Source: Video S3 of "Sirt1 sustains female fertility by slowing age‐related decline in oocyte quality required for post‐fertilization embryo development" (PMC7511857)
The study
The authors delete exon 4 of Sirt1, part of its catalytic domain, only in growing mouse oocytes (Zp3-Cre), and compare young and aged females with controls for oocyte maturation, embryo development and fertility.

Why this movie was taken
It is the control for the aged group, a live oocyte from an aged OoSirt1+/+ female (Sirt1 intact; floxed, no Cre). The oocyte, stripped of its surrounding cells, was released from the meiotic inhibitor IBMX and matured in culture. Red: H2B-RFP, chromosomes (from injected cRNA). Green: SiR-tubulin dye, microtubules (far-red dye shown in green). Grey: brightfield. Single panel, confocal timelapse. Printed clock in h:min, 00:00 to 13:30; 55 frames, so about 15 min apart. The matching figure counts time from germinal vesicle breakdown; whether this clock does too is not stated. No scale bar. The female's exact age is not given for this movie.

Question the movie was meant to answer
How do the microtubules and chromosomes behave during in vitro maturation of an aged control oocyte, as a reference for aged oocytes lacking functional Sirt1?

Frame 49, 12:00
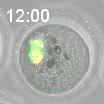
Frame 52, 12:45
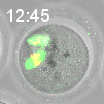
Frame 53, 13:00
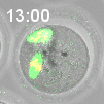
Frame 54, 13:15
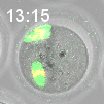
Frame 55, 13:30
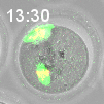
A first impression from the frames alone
Meiosis II spindle travels away from the polar body and then inward instead of staying beneath it. Seen: at 12:30 the two arrays are nearly touching. By 13:30 their centres are more than half an oocyte diameter apart in projection, and the lower spindle moves at least as much as the upper. Between 13:15 and 13:30 it also shifts inward while its chromosome band becomes uneven, and a dark granule clump overlaps its inner pole. Established: actin flow normally holds the mouse meiosis II spindle beneath a cortical cap, usually near the first polar body. Inference: cortical retention may be weak or not yet established in this aged oocyte, which could matter for the size of the second polar body. Depth changes as the polar body rotates into profile may exaggerate the separation.

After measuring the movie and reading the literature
Egg spindle and polar body drift apart
After this aged control mouse egg expels its first polar body, the new spindle and the polar body move apart as seen from above; the other three filmed eggs, two of them from young females, also do this, and nothing here shows that the spindle lets go of the egg surface.

When a mouse oocyte finishes its first meiotic division, it expels a small polar body and builds a second spindle near the cell surface. The first reader saw this spindle move away from the polar body in an oocyte from an aged control female, and suggested that its hold on the surface might be weak. The decisive test, distance to the surface in three dimensions, cannot be run on this film.

The separation is in the pixels. From 12:30 to 13:30 the chromosome masses go from 0.38 to 1.17 oocyte radii apart, the spindle moving 0.53 and the polar body 0.30 radii. The inward move is a single step between the last two frames. Over the hour the spindle's projected distance from the centre shows no fall, and its chromosome plate is no more uneven in intensity.

The starting point is misleading. The chromosome masses were 19 pixels apart in early anaphase, then appeared only 6 apart, so the division axis had turned towards the viewer. In brightfield the polar body lies over the face of the oocyte before it reaches the rim. Part of the apparent travel is therefore a change of view. A model with both bodies at constant depth fits the track, but that is inference.

All four filmed oocytes show separation: 1.17 radii here, 1.07 in the young control before its polar body collapses, 0.95 in the young mutant, 1.13 in the aged mutant. In the young mutant the spindle itself slides 0.40 radii in an hour while the polar body stays still. None of the four shows a sustained departure from the surface. So separation needs neither age nor loss of Sirt1.

Two measurements lean the other way. This spindle's travel and separation rate are the largest of the four, and it sits at the smallest projected radius. Tilt and depth could explain both, and with one oocyte per group an age effect cannot be judged. What drives the movement is untested.

The paper prints this final geometry in Figure 5d as 'M II arrest', without comment in the passages read. In human oocytes the angle between polar body and spindle is already reported to grow over hours, and larger angles to become likelier with female age.

My conclusion is an ordinary separation along the surface, exaggerated by projection, about 78% likely. Weak retention is unsupported but not excluded. Three-dimensional tracking for several more hours, in many young and aged oocytes, would decide it.

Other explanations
1. Weak or late cortical retention (first reader). For: largest spindle travel of 4, smallest projected radius of 4, last-frame gap 0.10 to 0.19 R. Against: a single inward step with no trend; tilt and depth explain it equally; spindle travel of 0.31-0.40 R/h in two young oocytes whose spindles stay peripheral. Needed tests, 3D spindle-to-cortex distance and F-actin, cannot be run. About 0.10.
2. Whole-oocyte rolling as sole cause. For: polar body moves from face to rim; granules shift by several px around frames 44-48. Against: median granule shift of 0-2 px per frame over 50-55; opposite motion of the two bodies would need them on opposite faces, about 1.1-1.5 R apart at frame 51, unlikely soon after cytokinesis. Mid-plane granules move little in a roll, so the test is not decisive and a partial roll is likely. About 0.10.
3. Age effect. Separation occurs in 2 of 2 young oocytes at similar size, but the fastest is an aged one; the two aged oocytes have the largest and the smallest spindle travel (0.53 and 0.18 R/h). One oocyte per group cannot test it. About 0.05, overlapping rival 1.
4. Stage drift, splice or display artefact: drift 0.6 px or less, clock continuous. Under 0.01.

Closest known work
Nearest: PMC9820079 (passages opened). Human MII oocytes: the polar body to spindle angle typically begins to increase after about two hours when they start close together. Same: separation over time. Differs: human, polarized light, older than this newly formed spindle.
PMC11645447 (passages opened): human MII oocytes rotated to measure the angle; about a fifth lie beyond 30 degrees; larger angles become likelier with female age; cites work that denudation affects it. Same: separation and an age link. Differs: static population data.
PMC8448345 (passages opened): mouse MII spindle held close and parallel to the cortex, then MII exit; not polar body separation.
PMC6168559 (passages opened): same lab, mouse MI; movies are maximum projections, and spindle size and migration were measured only in oocytes with spindles in the horizontal plane, which this one is not.
PMC3690527 (passages opened): MII spindle detachment under Cdc42 inhibition. PMC3179692 (passages opened): nothing relevant found.
Left as new: at most the hour-by-hour mouse track in four oocytes. Ten searches found no mouse report, but they match titles and abstracts only.

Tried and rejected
Splitting the two green bodies failed while they overlap (frames 50-52 merge), so chromosome masses were tracked; for frames 45-50 which mass is which is uncertain, the distance is not. My first claim that the young control separates most was withdrawn: its polar body collapses before the end. Granule matching for rolling was not decisive. The shell model cannot choose the face without z. Plate unevenness in intensity was measured and not found. S4 output cut off in a check was recovered in checks.

